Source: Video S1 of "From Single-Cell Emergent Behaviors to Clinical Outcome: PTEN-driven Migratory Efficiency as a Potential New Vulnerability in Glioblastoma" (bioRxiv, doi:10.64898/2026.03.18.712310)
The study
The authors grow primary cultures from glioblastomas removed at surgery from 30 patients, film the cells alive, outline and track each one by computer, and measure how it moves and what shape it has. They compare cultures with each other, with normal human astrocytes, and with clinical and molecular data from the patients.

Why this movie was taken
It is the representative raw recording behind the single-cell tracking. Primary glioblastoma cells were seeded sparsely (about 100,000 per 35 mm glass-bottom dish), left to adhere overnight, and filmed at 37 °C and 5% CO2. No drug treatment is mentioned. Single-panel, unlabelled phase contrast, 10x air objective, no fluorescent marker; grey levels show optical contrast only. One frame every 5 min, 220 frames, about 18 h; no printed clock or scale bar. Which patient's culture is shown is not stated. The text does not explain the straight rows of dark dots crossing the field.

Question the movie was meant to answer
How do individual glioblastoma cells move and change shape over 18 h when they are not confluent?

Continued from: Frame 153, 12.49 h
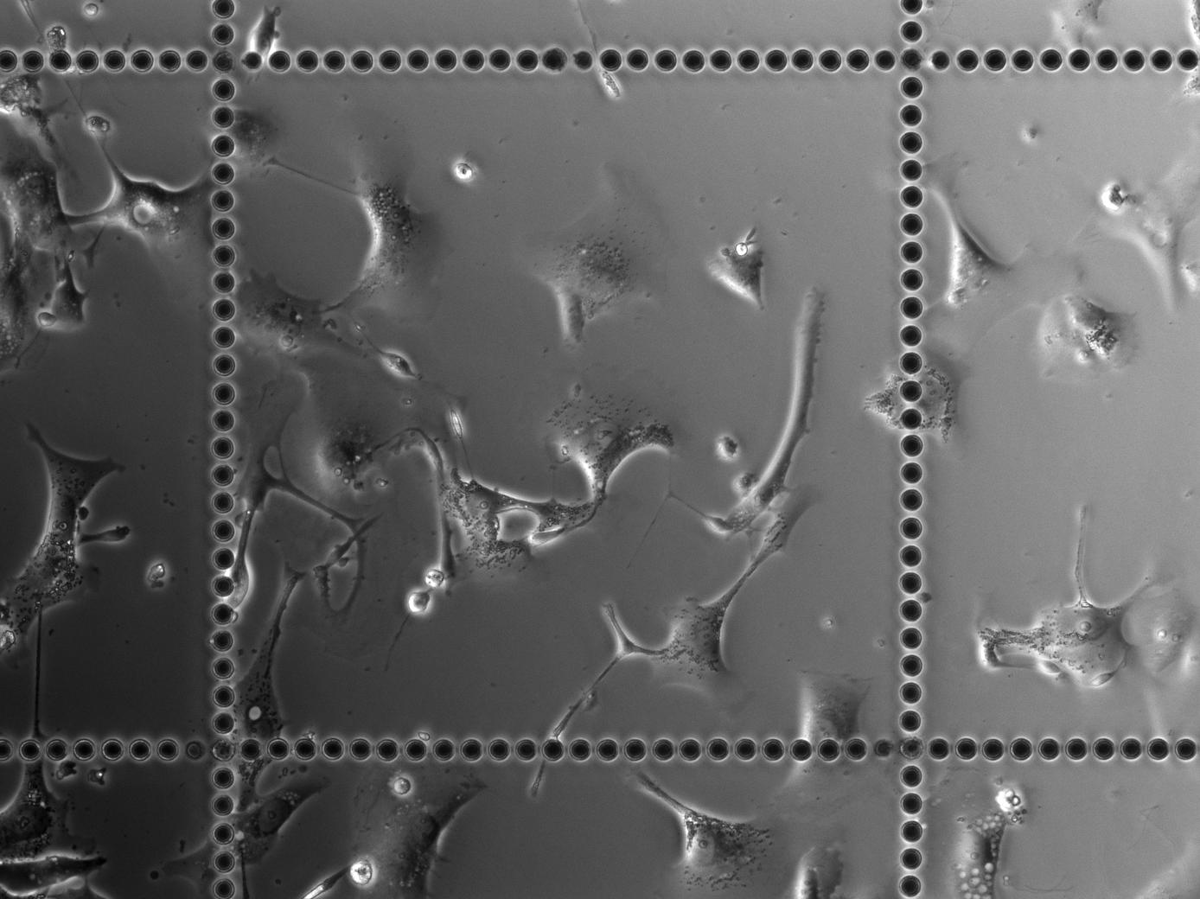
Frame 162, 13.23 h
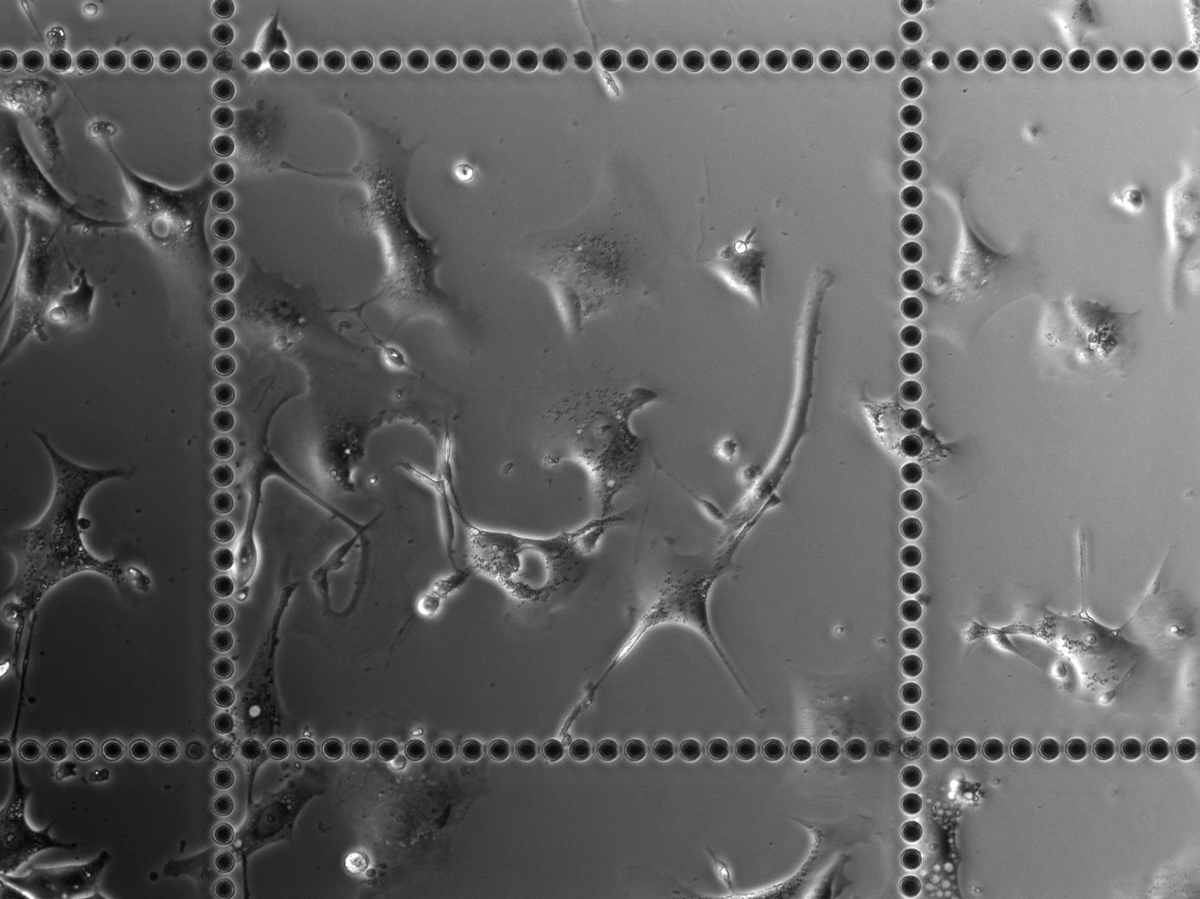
Arm release now turns into travel in some cells and only reshaping in others. The branched cell withdraws its forked arm by 12.66 h, then moves slightly toward the central pair as its far corner is drawn into a straight, thin tail and a faint lamella spreads ahead. Its long strand thickens near the body, and its tip is pulled back across the lower grid row by about 13.15 h. That order fits renewed actin assembly pulling against two rear anchors, one of which is partly yielding.

The crescent cell below the grid, probably the earlier traveller, retracts most of its tail between 12.66 and 12.74 h. Its body moves on, and by 13.23 h mostly a concave rear remains in view.

The upper-left granular cell does not keep its flank front: it narrows into a band with fans at both ends, probably through lateral myosin contraction. The left central cell compacts around a persistent cell-free gap, while the granular cell on the right-hand line pulls in its spread edges.

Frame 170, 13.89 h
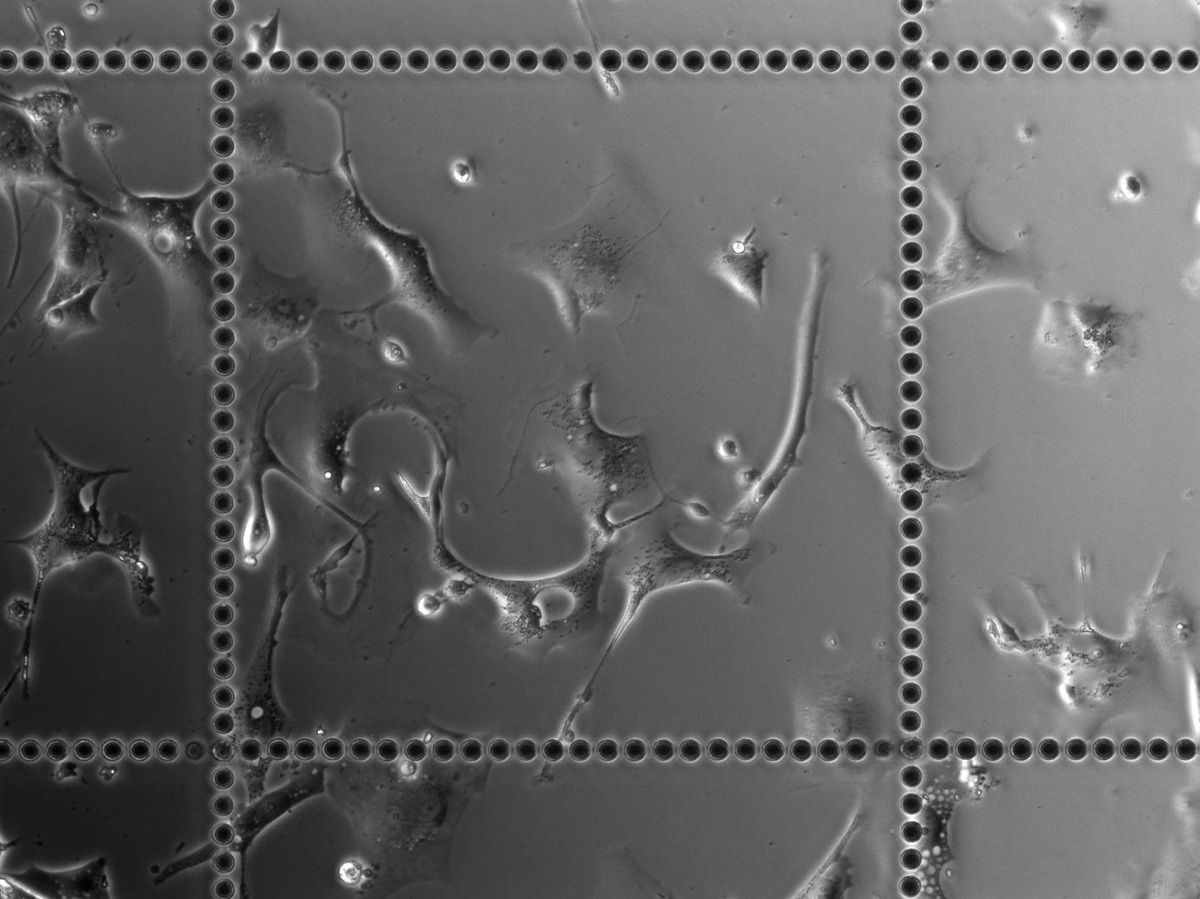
Selective release of anchors now lets the branched cell advance. Its straight corner tail disappears between 13.40 and 13.48 h, within one frame, supporting its reading as a rear, and the body then shifts toward the long spindle and spreads a blunt lamella beside the spindle's base. The long strand still holds, and its tip creeps back out past the grid row after 13.32 h, so that anchor is renewed rather than lost. Local adhesion failure under myosin tension has probably freed one side for actin-driven spreading.

The upper-left granular cell resolves its two-fan state: its upper fan narrows to a thin process between 13.64 and 13.81 h, while the lower end stays spread and a faint lamella appears on the grid-facing flank. The right central cell shortens its hooked upper arm between 13.81 and 13.89 h, leaving a spike.

The granular cell on the right-hand line elongates into a spindle astride it. Beyond the left line, the cell that drew in its side arm spreads a small ruffled margin from a lower corner, around a loose bright particle. Protrusion has therefore moved to a new site rather than restarting in the old stub.

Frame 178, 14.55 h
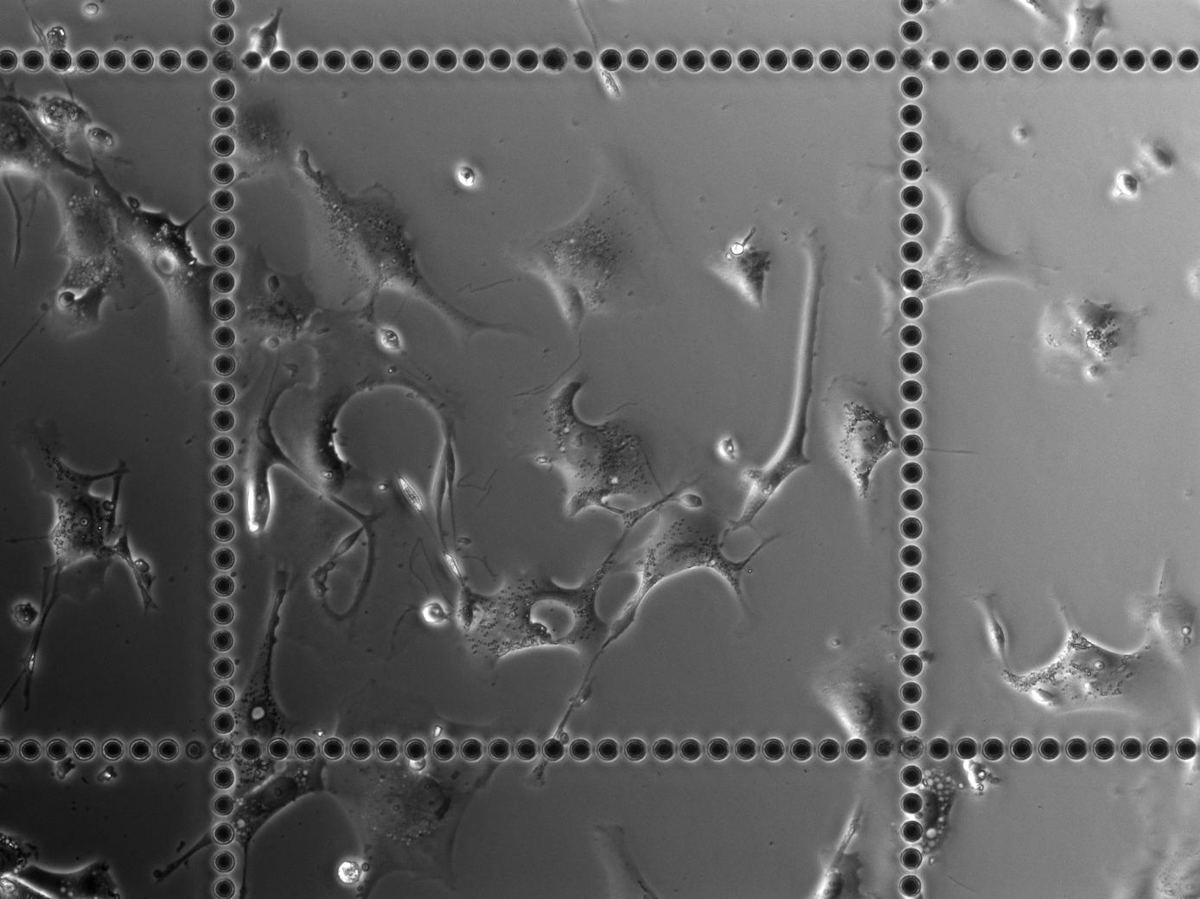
Anchored edges now give way or tighten, and two apparent advances fail to last. The granular cell on the right-hand grid line pulls its far arm back between about 14.14 and 14.22 h, leaving only a straight retraction fibre, then broadens entirely on the near side. Its crossing was therefore a temporary excursion, probably reversed by myosin contraction against weak distal adhesions.

The branched cell draws its blunt front beside the spindle's base into two pointed arms, with a taut arc between them and its long strand. The strand still holds and thins, so the advance I described at 13.89 h has probably stalled under tension. A rounded gap opens where the left central cell's stretched arm borders it, while that cell's own deep upper arc flattens and its body spreads.

The upper-left granular cell loses its upper process between 14.30 and 14.47 h, flattens broadly on that side, and narrows its formerly spread lower end into a tail: another polarity switch.

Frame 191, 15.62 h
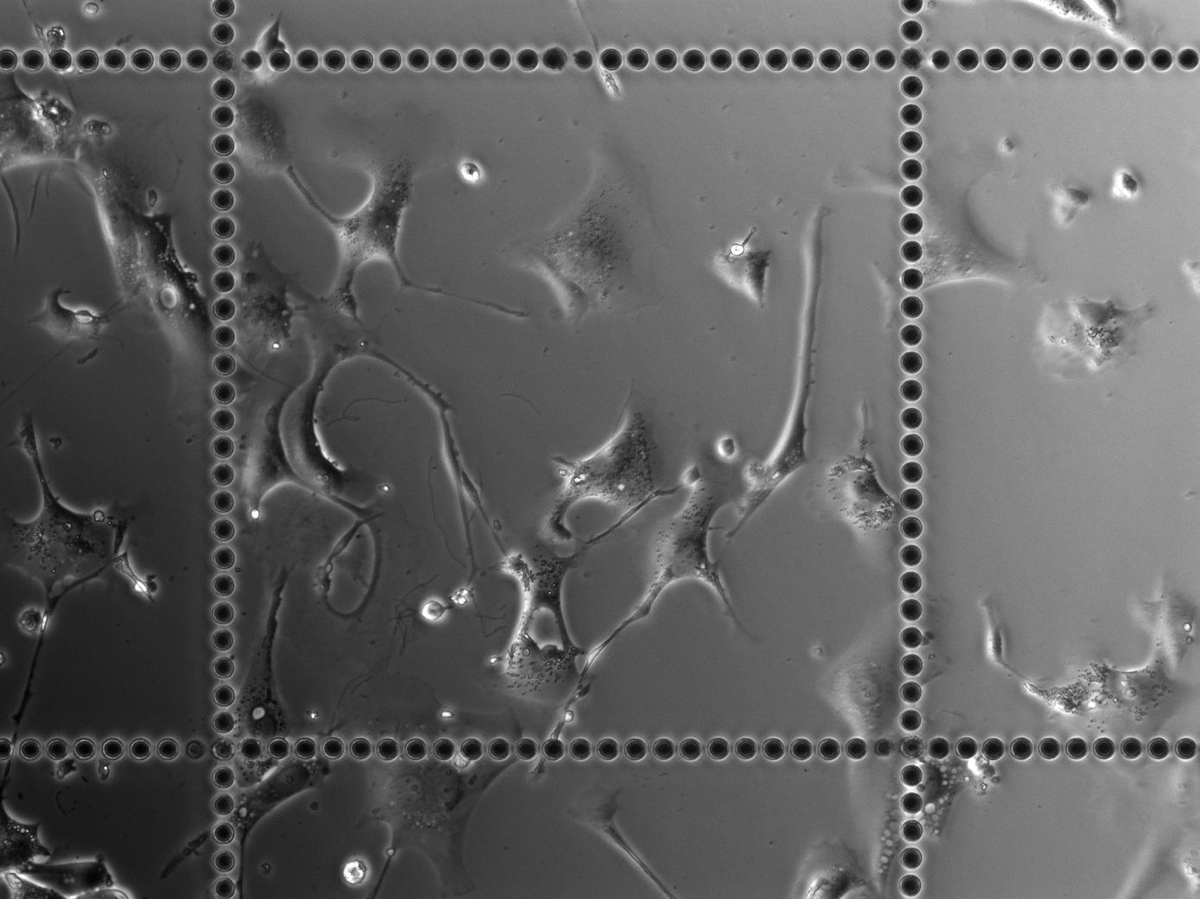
Contraction now narrows several cells between anchors that still hold, so tension turns them more than it carries them away. The left central cell shows this best: after 14.88 h it draws in its broad left side and by 15.62 h is a narrow band around its persistent gap. A straight process left on that side is still present at 15.45 h and lost by 15.62 h, as expected of late adhesion release under myosin tension.

The branched cell loses its side fork toward the spindle by 14.88 h, narrows, and extends a blunt end past the spindle's base by 15.12 h. Its long strand still holds, so the stall I proposed at 14.55 h was partly a change of direction.

The right central cell swings its hooked upper arm sideways by 14.88 h and shortens it by 15.62 h. The upper-left granular cell again becomes multipolar, its flanks bowing between several arms while its tail thins to a taut thread.

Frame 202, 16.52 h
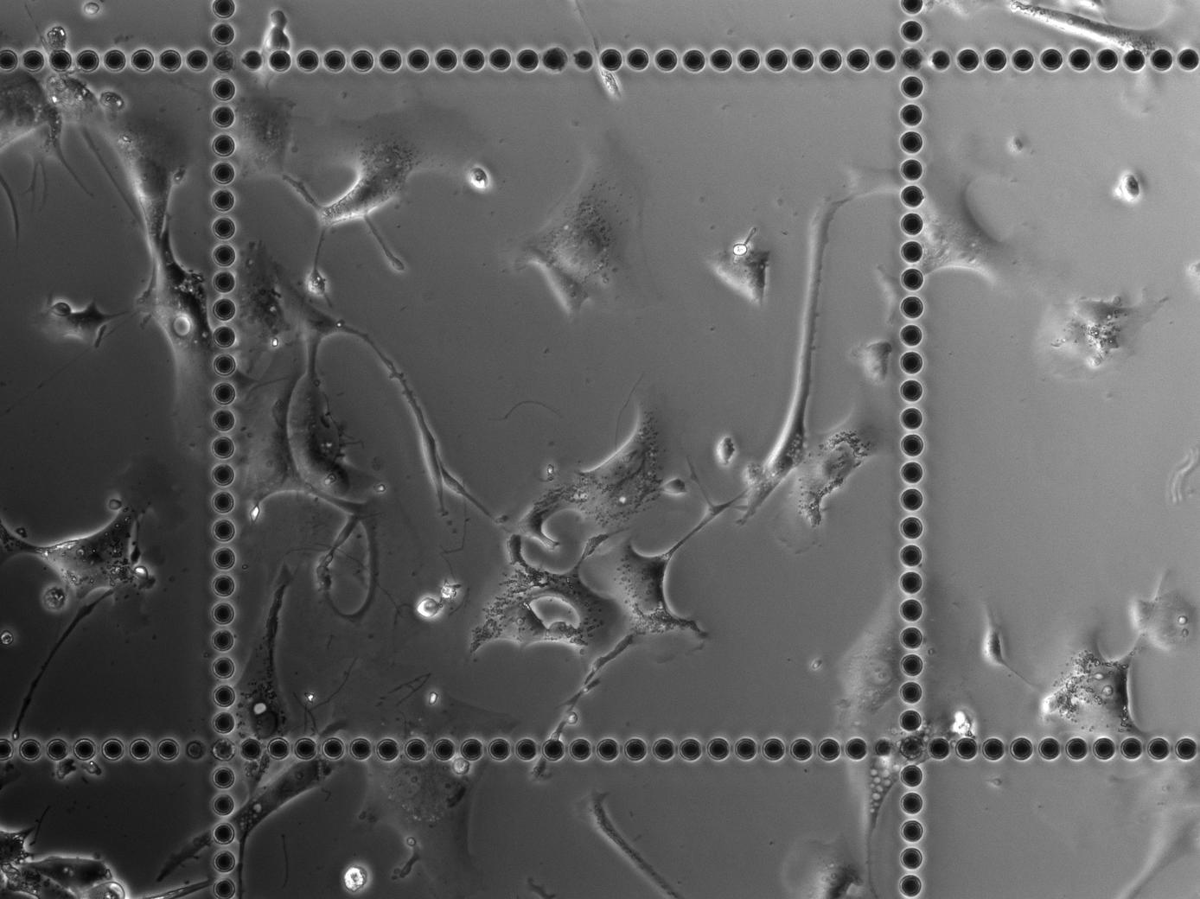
The cells turn again, but now re-spreading in one place follows retraction in another. The branched cell reverses the direction I proposed at 15.62 h: its body shifts back toward the left central cell, and by 16.52 h the blunt end beside the spindle's base is a thin, taut arm. Its lower side arm is still long at 16.36 h and a stub by 16.52 h, while the long strand holds, as expected of myosin tension acting on unequal adhesions.

The left central cell re-spreads from about 16.1 h, forming a broad granular margin around its still-open gap, so its narrowing was reversible.

The upper-left granular cell shortens its long side process after about 16.2 h, then becomes a crescent between 16.36 and 16.52 h. A broad, thin lamella now opposes its concave rear, and a thread with a swelling still tethers it, probably cytoplasm left in the tail. By contrast, the granular cell just inside the right-hand line travels toward the spindle's base and spreads against it.

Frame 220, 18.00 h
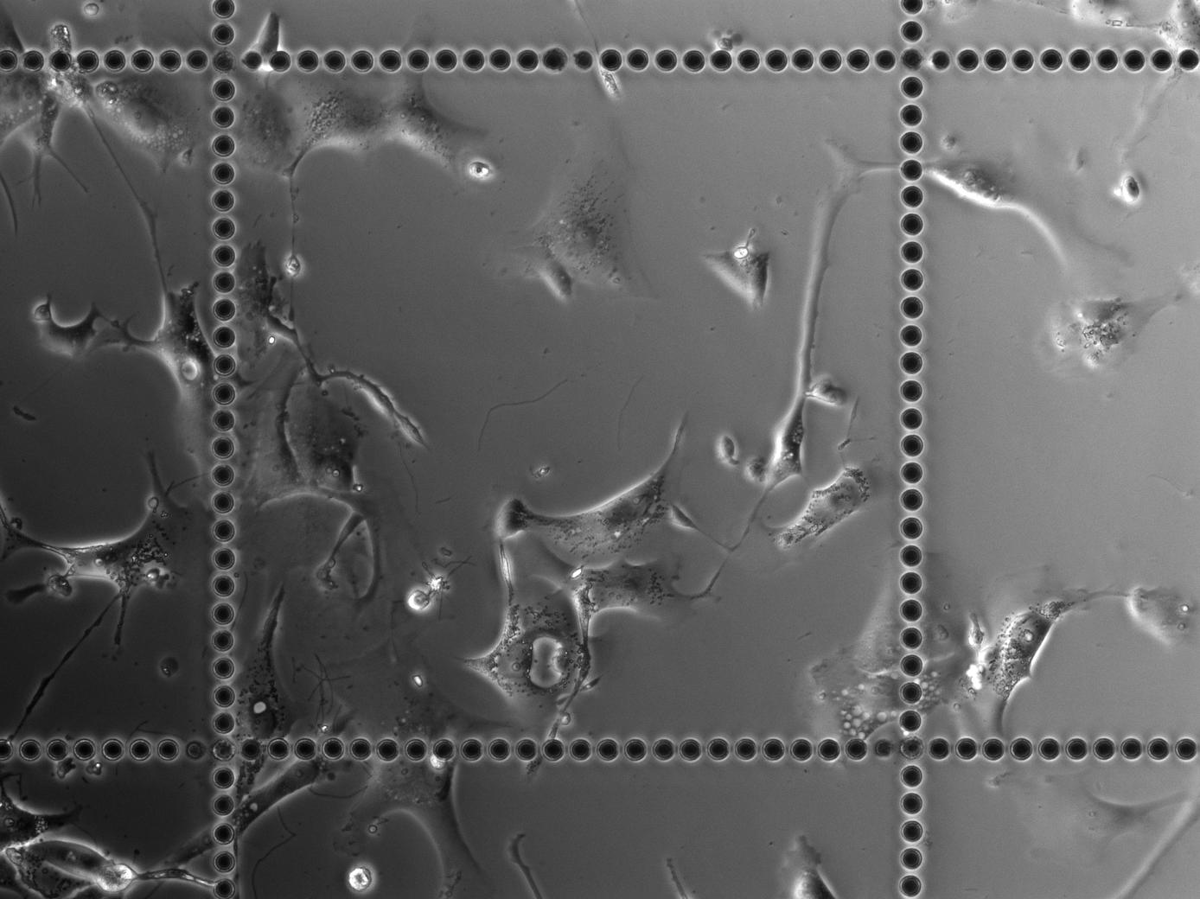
The cells end as they began, with unequal adhesions deciding which contraction becomes travel. The branched cell drops its lower side arm between 17.01 and 17.26 h and swings its body toward the right central cell, while its long strand holds: a pivot, so the shift toward the left central cell at 16.52 h did not last. That neighbour gathers around its persistent gap as the space between the central pair opens, leaving one taut strand linking them by 17.75 h. The upper-left granular cell withdraws its long process by 17.01 h and re-spreads as a band toward the grid line, still tethered.

Beyond the right-hand line, the upper cell collapses its lamella into a spindle from about 17.0 h. Real travel occurs too. The vacuolated cell's body crosses the lower grid row between about 16.7 and 17.3 h, into a corner already occupied by the thin, formerly ruffled-front cell, so which of them owns the faint margin ahead is unclear. The lower-right crescent, the granular cell followed there since the start, advances toward the line with its rear bowed. Reshaping is thus nearly universal in this field, whereas lasting displacement belongs to some cells only, probably those whose polarity persists.

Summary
These patient-derived glioblastoma cells move when protrusion, adhesion and contraction become coordinated. In adherent cells generally, actin assembly extends lamellae, integrins anchor them, and myosin pulls edges inward. Phase contrast shows the resulting behaviour, so those molecular roles are inferred here. Cells were already polarised in different forms at 0 h. By 2.05 h one cell had lost a taut tail abruptly, consistent with rear adhesions failing. From 2.9 to 4.5 h the upper-left granular cell exchanged front and rear, and it repeated such switches until 18 h. The cell under the long spindle left its neighbour between 4.68 and 5.42 h, crossed the grid row by about 7.2 h, and kept a taut tail to the branched cell until it snapped back within one frame at about 10.7 h. Between 11 and 16.5 h, several arms failed within minutes while others held for hours, so contraction often turned or narrowed cells. By 18 h some cells had clearly relocated, while the small triangular cell had barely moved.

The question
Partly answered. Individual cells move intermittently, alternating among spindles, crescents, fans and branched forms, with slow spreading and rapid arm loss. Reshaping need not produce travel: the upper-left cell's repolarisations (2.88, 4.52, 6.25 and 12.49–16.52 h) repeatedly changed its heading, and the branched cell pivoted around its strand (13.89–18.00 h). Net displacement spans a wide range. Over 18 h the triangular cell shifted about 0.01 of a grid-square side, the granular cell beyond the right-hand line about 0.3, and the gap-bearing cell about 0.4; the crescent moved about 0.3 by 8.1 h and later approached the field edge. Cells therefore differ widely within one culture. Contacts may influence direction, but this is unproven. One unlabelled field without a scale cannot give absolute speeds, patient differences, comparison with astrocytes or molecular causes.

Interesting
1. One cell carries a ring-like gap from 0 to 18 h. The early "dark neighbour" and the later "left central cell" can be followed as the same cell, and the authors' tracked version of this footage gives it one trajectory. It moves sideways until about 9 h, then turns toward the lower grid row, keeping its gap while it narrows, spreads and collapses arms. The persistence is clear; its nature is not: a stable transcellular opening, fused arms or a vacuole. Membrane and extracellular dyes with confocal stacks would test this.

2. Threads with swellings trail or link cells (9.7–12.2, 13.23, 18 h). On the upper-left cell one swelling formed from its retracting forked rear, favouring trapped cytoplasm. Migrasomes do form on migrating glioblastoma cells [PMC10826056], but some swellings here are about as long as a nucleus, probably too large; tumour microtubes remain possible. F-actin, tubulin and TSPAN4 imaging, plus laser cutting to measure recoil, could distinguish them.

3. A heavily vacuolated cell, first clear at about 6.7 h, travels along the lower grid row and crosses it at about 16.7–17.3 h. Its vacuoles may be macropinosomes, swollen endolysosomes or a stress response. Extreme macropinosome-derived vacuolation can be induced in glioblastoma cells and then kills them [PMC3118192], yet this cell stays motile for about 11 h. Its identity over that span is likely, the cause unknown. Dextran uptake, LAMP1 labelling and viability dyes would help.

